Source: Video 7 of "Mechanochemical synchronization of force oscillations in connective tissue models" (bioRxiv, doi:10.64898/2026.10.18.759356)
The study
The authors embed multicellular spheroids of fibroblasts in 3D collagen gels, measure over many hours how they pull on the surrounding matrix, and test which mechanical and chemical signals control these forces.

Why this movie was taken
Most recordings in the study are brightfield movies that follow beads in the gel; this one images the collagen fibers directly. Two neighboring spheroids, each made from 4000 primary human breast cancer-associated fibroblasts (luminal B carcinoma), lie in a 1.2 mg/ml collagen I gel. No drug treatment is mentioned. Single grayscale panel: confocal reflection signal, in which the collagen fiber network appears bright; no fluorescent marker is described. The two large rounded bodies, cut off at the upper left and lower right, are the spheroids, imaged in their equatorial plane. One frame per minute; printed clock runs from 00h 00min to 07h 59min. How long after embedding the clock starts is not stated. Scale bar 200 µm.

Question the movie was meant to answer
How do the collagen fibers around and between two spheroids move and change over time, and does the network stay continuous or break?

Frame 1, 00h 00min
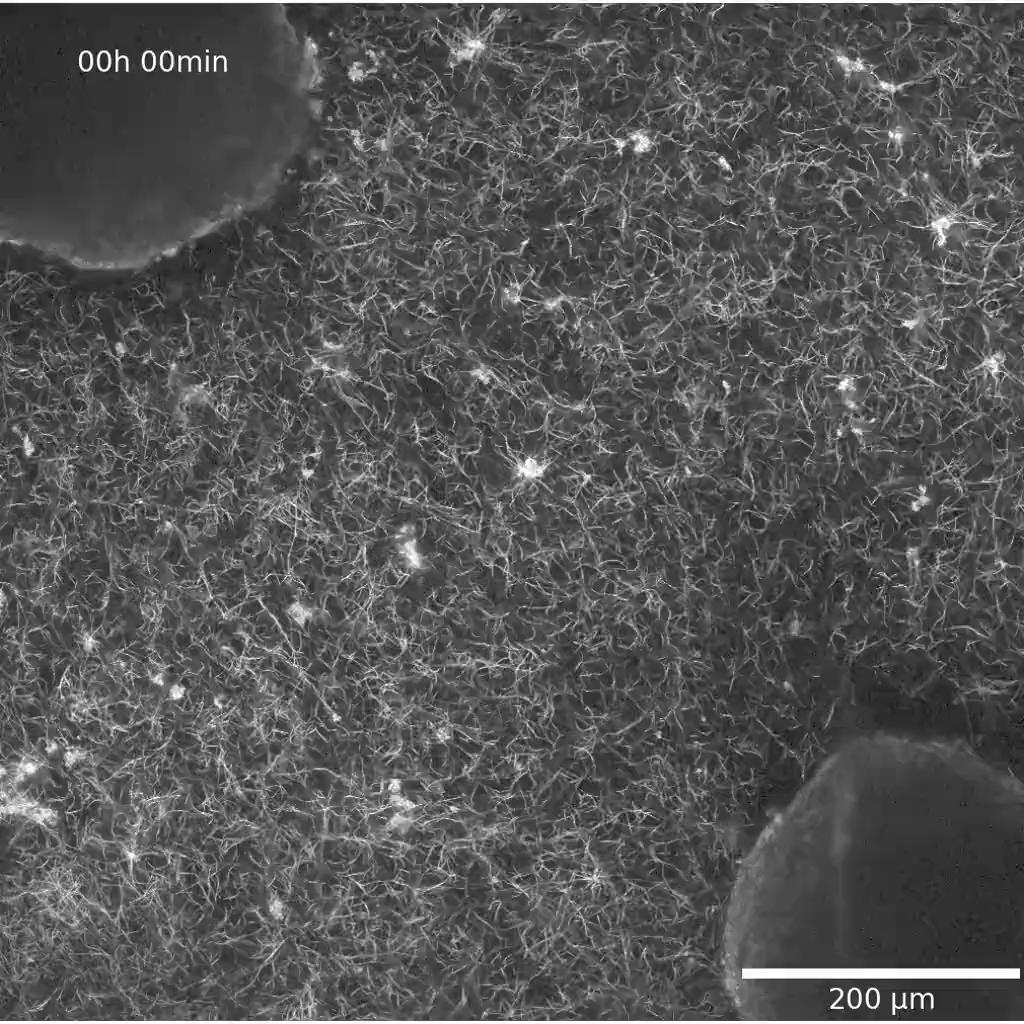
Two balls of about 4000 cancer-associated fibroblasts each sit in a collagen I gel that is their only visible mechanical link. Fibroblasts generally grip collagen through integrins and pull with actomyosin. Because collagen fibers buckle under compression but straighten, align and stiffen under tension, such pulling can travel far through a network. The movie tests how fibers around and between the spheroids respond, and whether the network holds together or breaks under load.

At this point the matrix looks largely unremodelled: fibers are short, curved and randomly oriented, with no radial fans around either spheroid and no aligned band linking them. Slack, wavy fibers suggest little accumulated tension, though cells may already be pulling weakly. Both spheroids have smooth, compact borders with no invading strands, although reflection shows cells poorly. Scattered star-shaped clumps, probably collagen aggregates formed during gelation, should serve as natural landmarks for displacement.

A fiber-poor rim borders both spheroids, clearest over the top of the lower one. It could be a real gap or sparse collagen left by gelation, but reflection also misses fibers steeply tilted to the imaging plane, and the spheroid may shadow its surroundings, so I would not call it a rupture.

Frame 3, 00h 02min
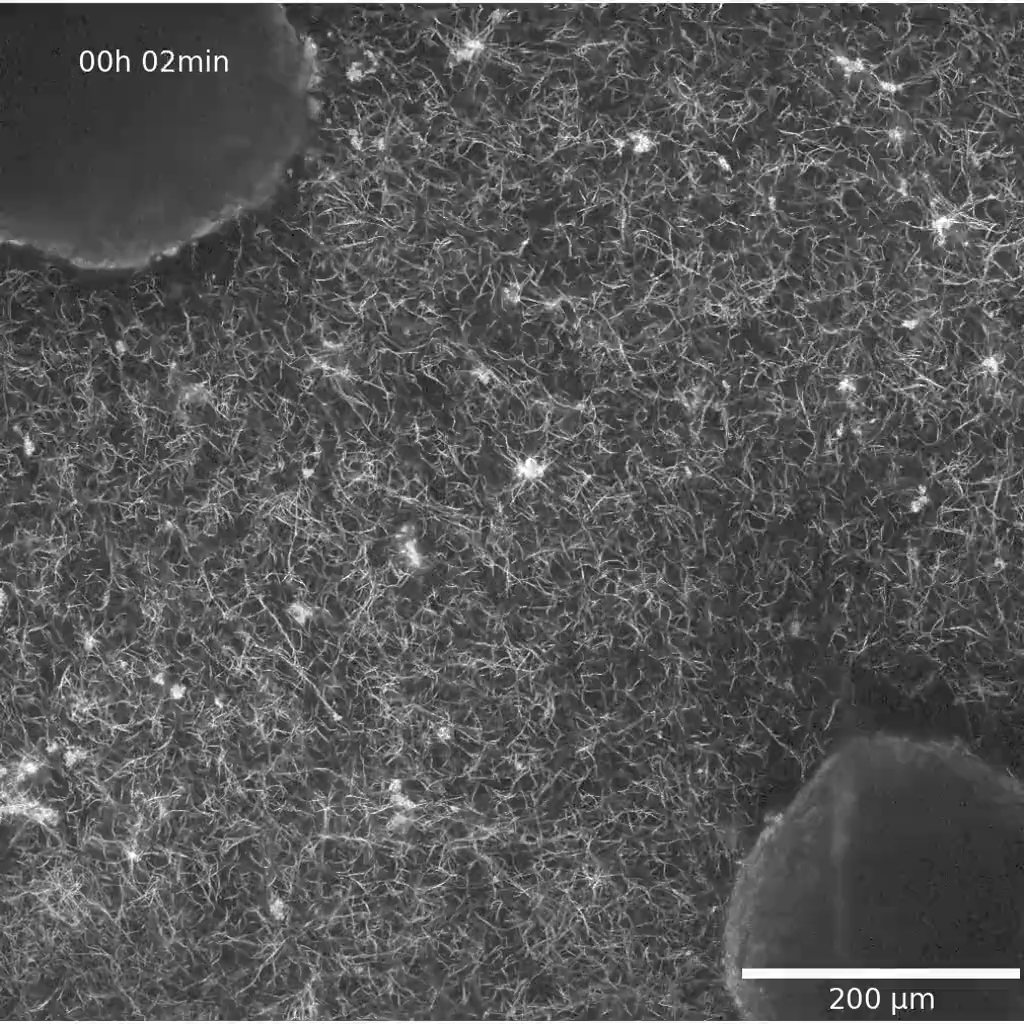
The fibroblasts have probably already begun to draw the network in. Over two minutes, gel within about 150 µm of the upper spheroid moves roughly 1 µm toward it on every visible side, and gel beside the lower spheroid moves about 0.5 µm toward that one. The large star midway between them, where the two pulls oppose, hardly moves. A pattern that converges on each spheroid and fades with distance fits cells pulling on collagen better than a shift of the whole gel. The pull is still too small to straighten fibers: those in the gap remain curved and randomly oriented, and both spheroids keep their outlines.

What changes more visibly is which fiber segments show, mostly in the gel above the lower spheroid, where some dim and others appear while neighbouring clumps stay put. A slight vertical shift of gel or focal plane probably brings different fibers into the thin optical section; assembly or degradation across so wide an area in two minutes is unlikely. Sideways displacement of the network is therefore a safer readout of contraction than the appearance or loss of single fibers. The network shows no new gap.

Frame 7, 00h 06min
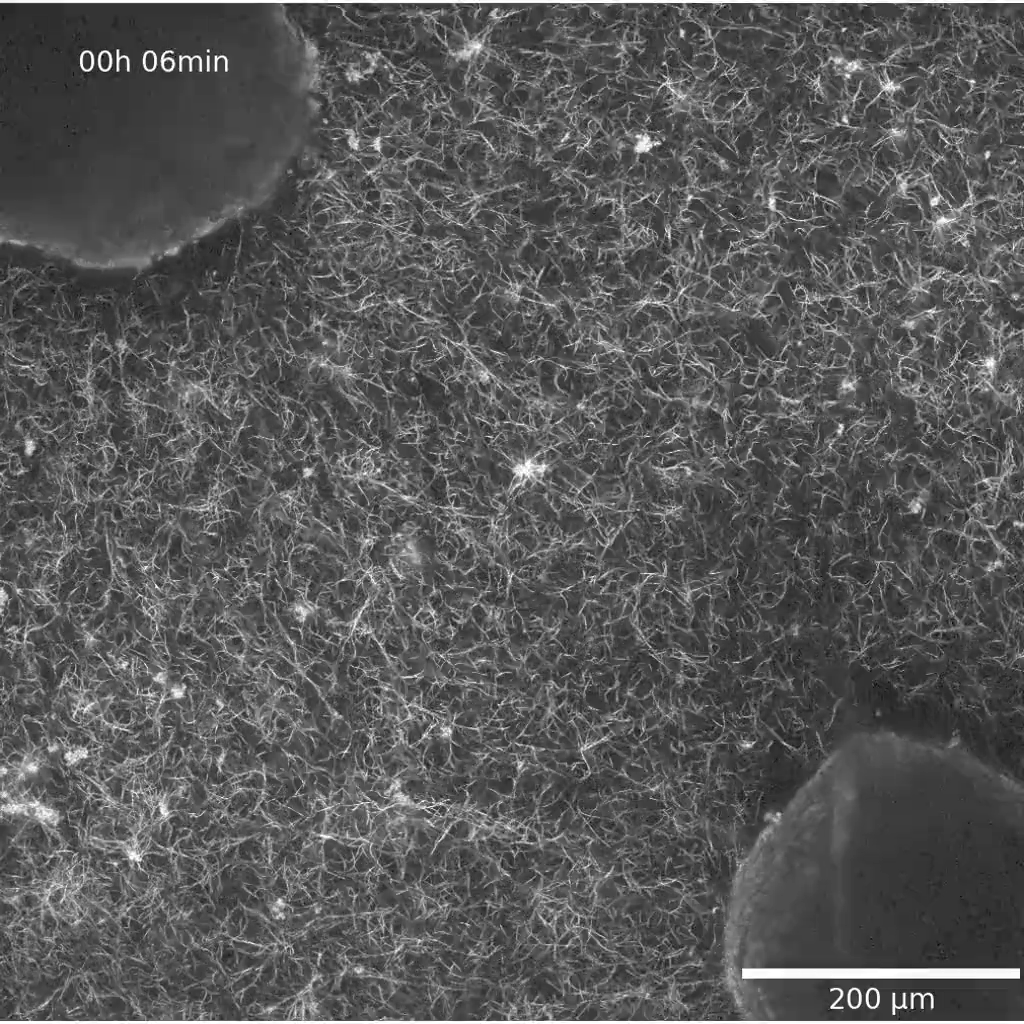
The fibroblasts go on drawing the network in, steadily but by distances too small to see at a glance. In four minutes the gel nearest the upper spheroid moves another 1.2–1.6 µm toward it, and gel beside the lower spheroid 0.6–0.9 µm. The star-shaped aggregate midway moves only a few tenths of a micrometre, so it sits where the two pulls nearly cancel and is a poor gauge of contraction. No radial fans or connecting band have formed. Probably slack fibers are being taken up first, with cells pulling through integrins and actomyosin, before enough tension builds to align them.

Several clumps fade while other fibers and clumps sharpen across the whole field. A small vertical shift of the gel or focal plane would do this far from cells; beside the spheroids, where the turnover is somewhat stronger, deformation by the cells may add to it. The fiber-poor rim above the lower spheroid darkens briefly and then recovers without widening, so it gives no evidence of tearing or digestion.

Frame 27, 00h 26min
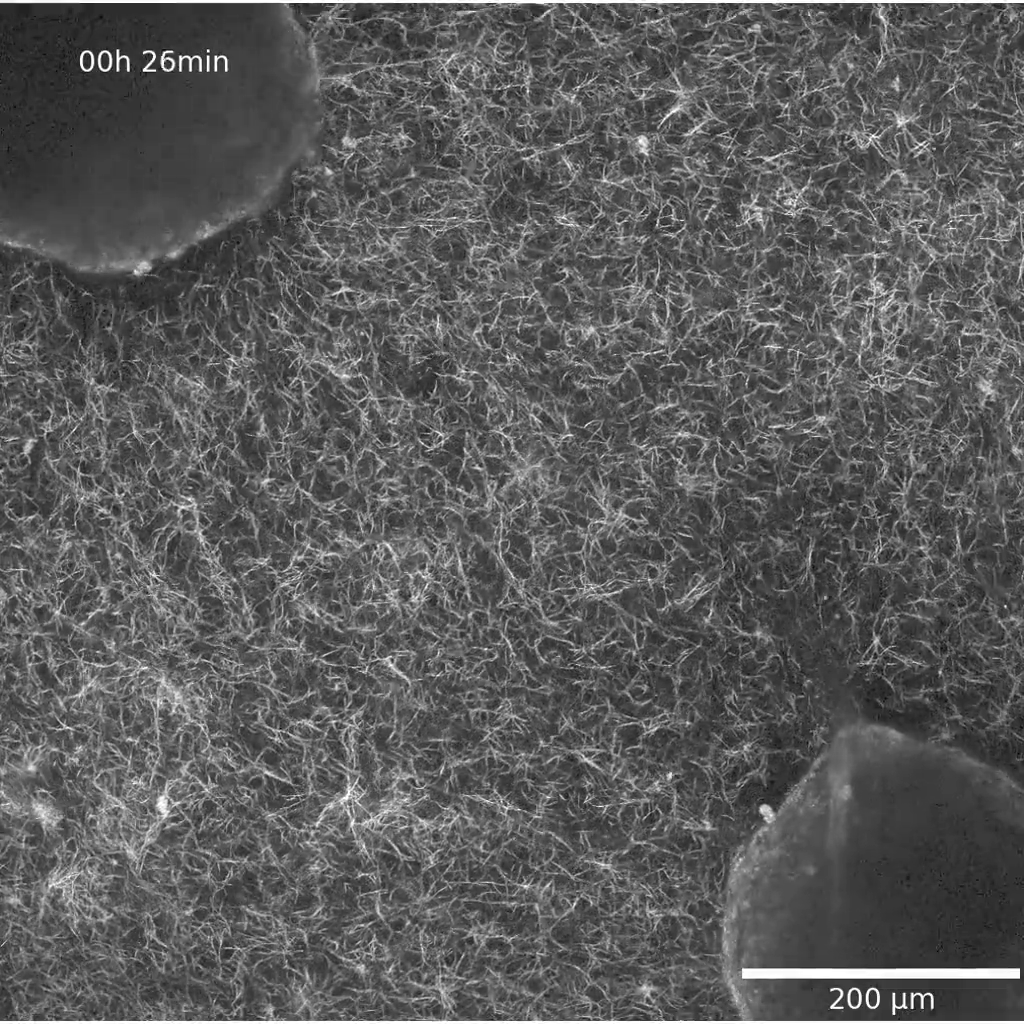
The fibroblasts of the upper spheroid pull hard, then briefly let go. Until about 00h 17min the gel around it keeps moving inward, by roughly 4–5 µm on all visible sides; between about 00h 17min and 00h 24min the same gel springs back outward by a little over 1 µm, and its border shifts outward with it. Gel beside the lower spheroid follows, moving outward about 2 µm on the flank facing the open gel from about 00h 20min. Outward motion on several sides at once fits a drop in contractile force spread across the spheroid, and the rebound shows that the collagen still stores elastic tension. In other work, spheroids of primary luminal B breast cancer cells also relax and re-contract in synchronised twitches [PMC7192581]. A uniform shift of the gel accounts for only part of the movement.

Both spheroid borders therefore end a few micrometres farther out without any need for cell spreading. Beside the upper spheroid's facing flank, fibers begin to point slightly toward it. One straight line of collagen runs outward from its side, possibly tensed, possibly just newly in plane. The central star fades stepwise and vanishes as other fibers appear field-wide, so the section is also drifting vertically. No connecting band or gap appears.

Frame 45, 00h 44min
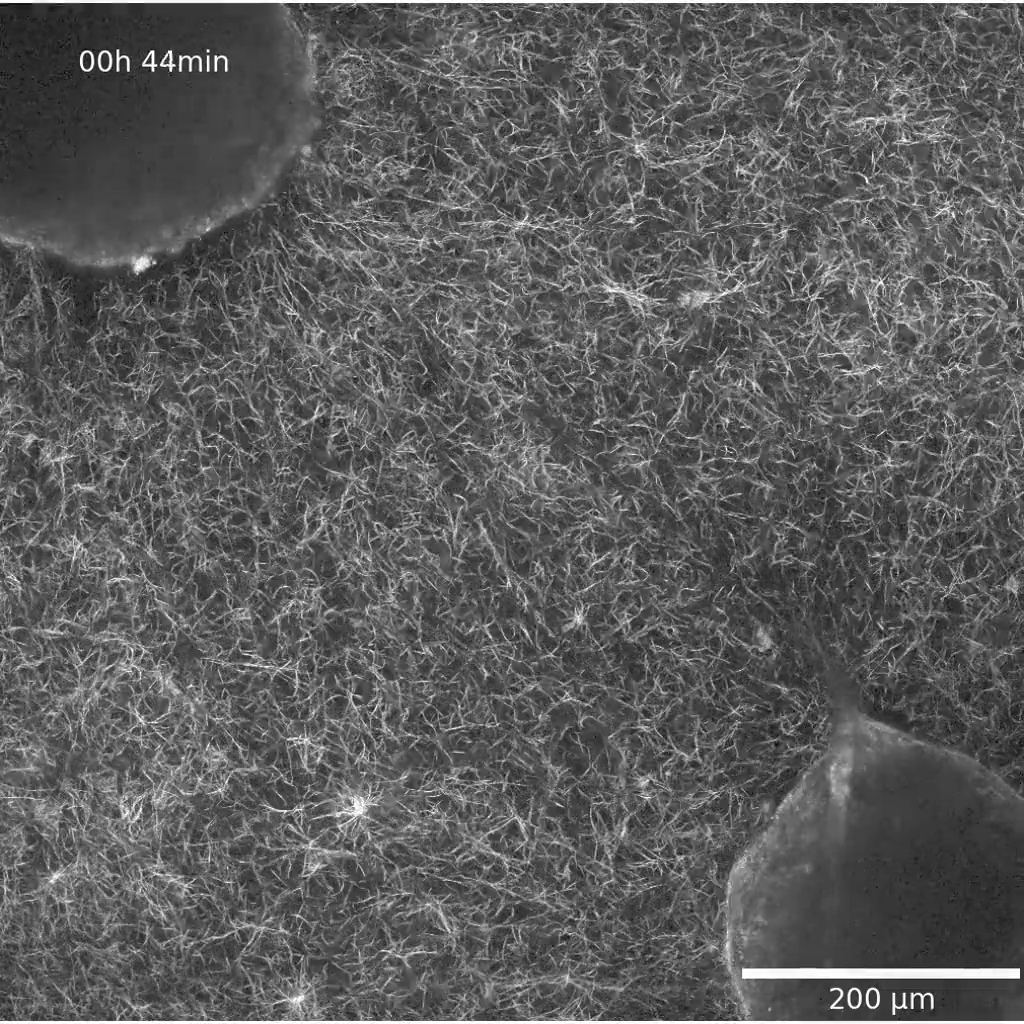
The fibroblasts resume pulling, and the matrix now shows it in both movement and fiber shape. Gel within about 100 µm of the upper spheroid moves some 4 µm farther inward, about 6 µm on the flank away from the other spheroid, and gel more than 200 µm away still creeps 1–2 µm in the same direction. Fibers off the facing flank turn clearly more radial, as expected when slack collagen is straightened under actomyosin tension. The spheroid's border and its attached clump retreat slightly with the gel.

The lower spheroid is slower: its matrix goes on relaxing outward until about 00h 30min and then turns inward. At its top the border sharpens into a peak, and straight, hazy fibers fan from it toward the upper spheroid. These could be tensed collagen or cells starting to protrude along it, and vertical drift still replaces fibers field-wide, so part could be structure newly in plane.

The star left of the lower spheroid shifts by at most about 1 µm, but it lies far from both surfaces, where little movement is expected. The straight line beside the upper spheroid is gone. No break appears between the spheroids.

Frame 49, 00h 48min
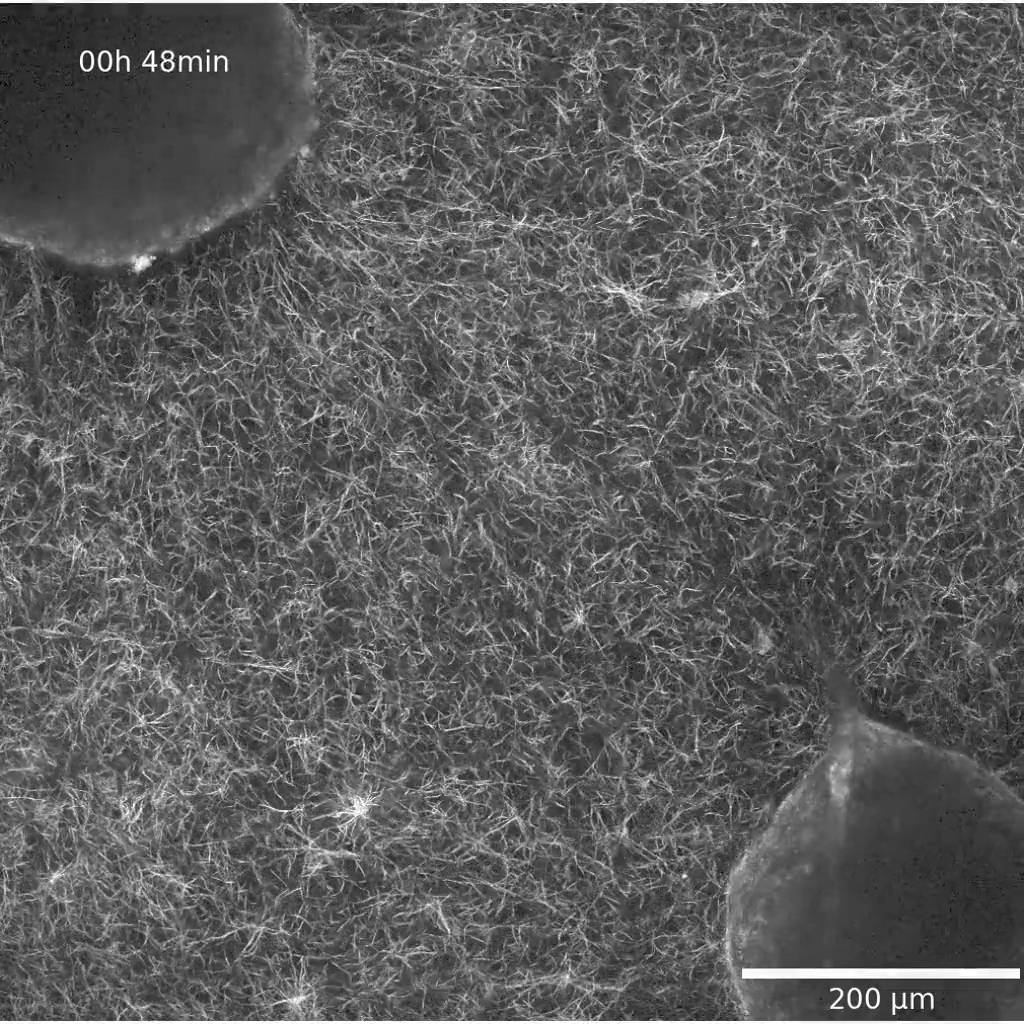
The fibroblasts continue to pull slowly and without interruption over these four minutes. Gel on the outer and facing flanks of the upper spheroid moves about 0.6–1.2 µm inward, and gel beside the lower spheroid about half a micrometre, a pace of a few tenths of a micrometre per minute that only becomes obvious when added up. The pointed border at the top of the lower spheroid keeps its position and shape, and the fibers off the facing flank of the upper spheroid stay roughly radial. Their persistence, together with the inward movement, favours collagen under real tension there, although at the lower peak it does not separate tensed fibers from cells protruding along them. The hazy fan above that peak looks slightly fainter at its outer end.

The star left of the lower spheroid does not move measurably, since it is far from both pulling surfaces. Single fibers still swap in and out of view in the far gel, which fits continued slight vertical drift better than remodelling by cells. No break opens between the spheroids.

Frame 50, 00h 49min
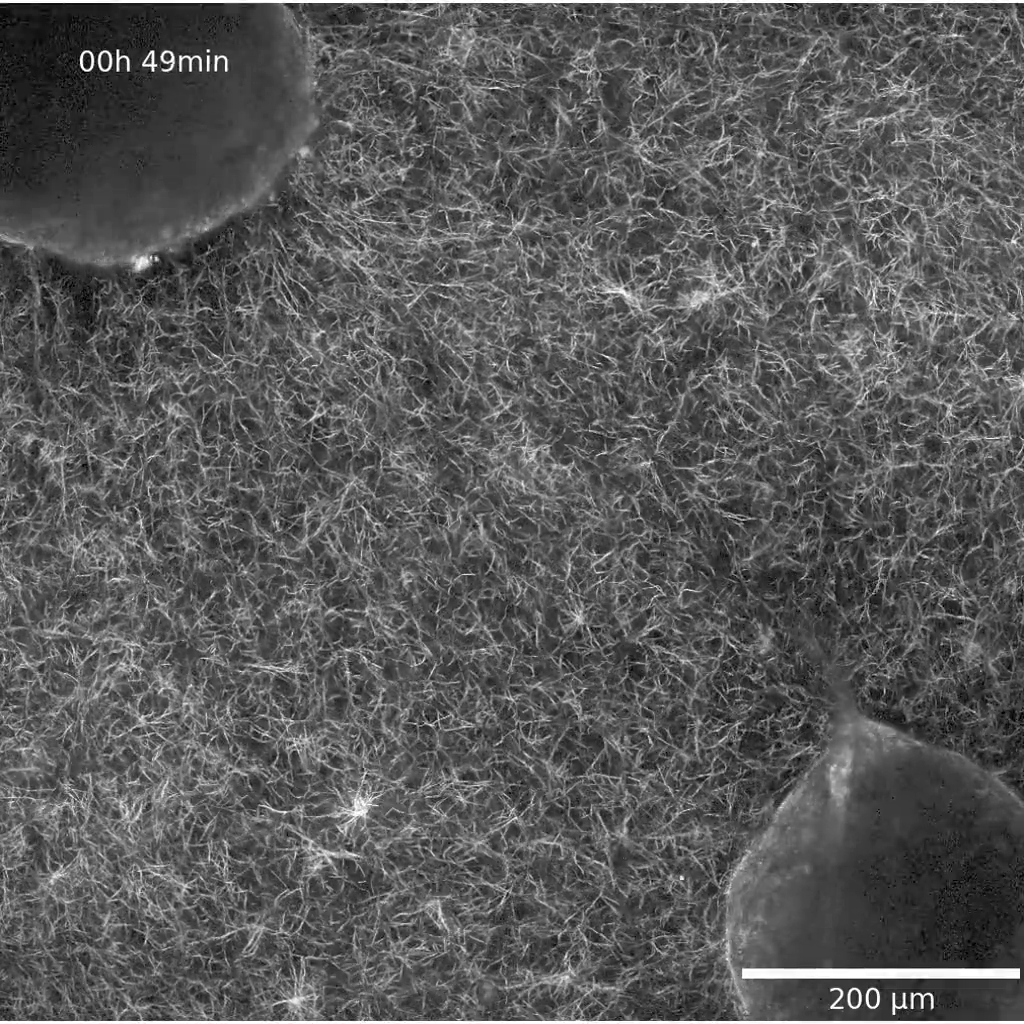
The fibroblasts cause no deformation that can be resolved in this single minute: gel beside both spheroids moves by only a few tenths of a micrometre or less. That does not mean they have stopped pulling, because this step lies within a steady inward creep of similar pace. The peak on the lower spheroid keeps its position and shape, and the fibers between the spheroids form no aligned band and open no break. Many fiber segments change at once across the whole gel, near and far from cells, more than in any other minute of the movie so far; an abrupt step of the optical section explains this better than any cellular event.

The material at the peak is smooth and grey like the spheroid itself, with few resolved fibers. That leans toward cells or cell processes extending into the gel rather than a tensed collagen bundle alone, although blurred fibers just out of plane could look similar. A brighter streak continues from the peak into the spheroid, perhaps reflective cells or collagen gathered there, and it keeps its form over this minute.

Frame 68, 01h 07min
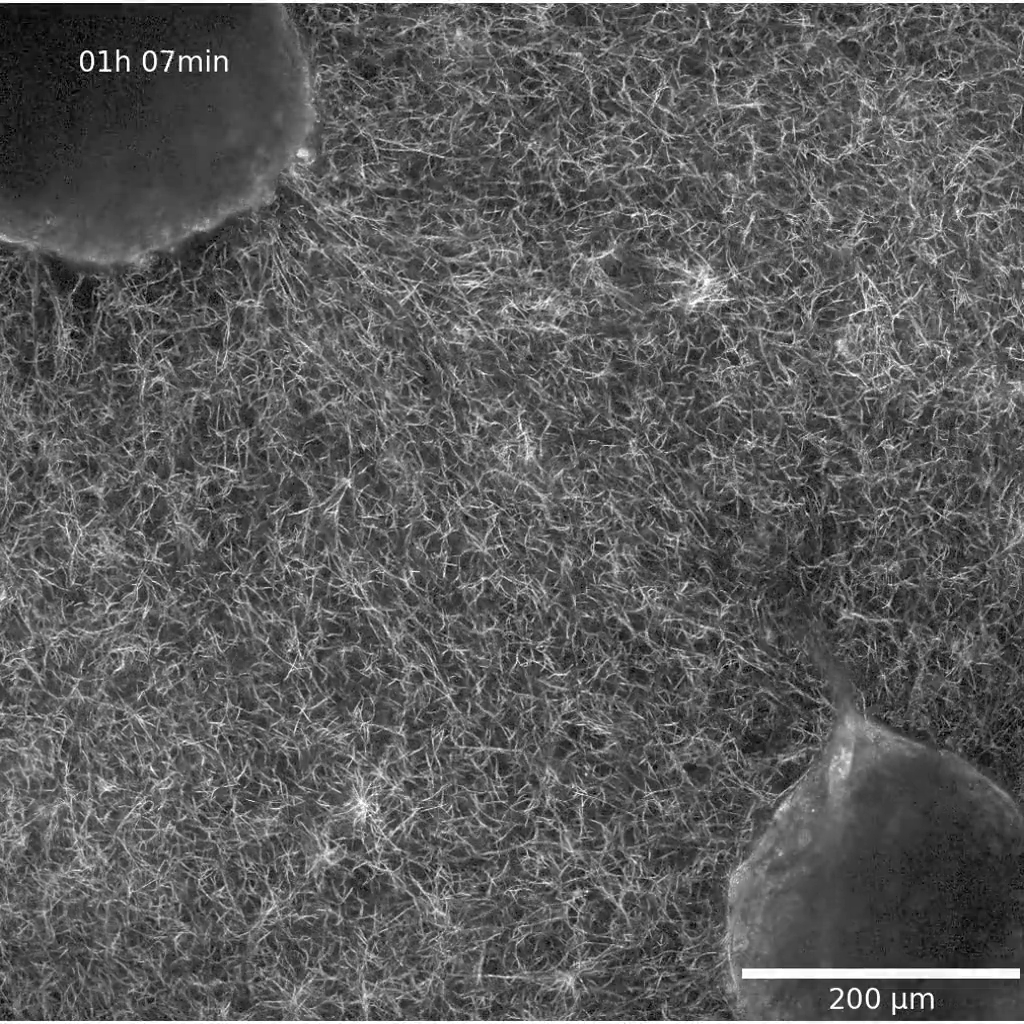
The fibroblasts of the upper spheroid are tensing the adjacent matrix and reeling it in. Over 18 minutes the gel on its facing and outer flanks moves nearly 5 µm toward it, and gel well over 200 µm away follows by about 2 µm. On the flank facing the other spheroid, collagen fibers form a clearer fan that converges on the border and persists while the optical section keeps drifting. Alignment and inward movement together make integrin-linked actomyosin pull the likely cause; some recruitment of new fibers into the plane remains possible.

The lower spheroid pulls less evenly: gel on its flank away from the open field moves about 2 µm inward, while gel on the facing side hardly moves. It keeps its peak, and the smooth grey streak beyond it now points more distinctly toward the upper spheroid, which fits a cell process or tensed collagen, but its tip does not clearly advance. Some longer, straighter fibers appear between the spheroids, though no continuous band joins them.

The star left of the lower spheroid, far from both surfaces, barely moves. The network shows no break.

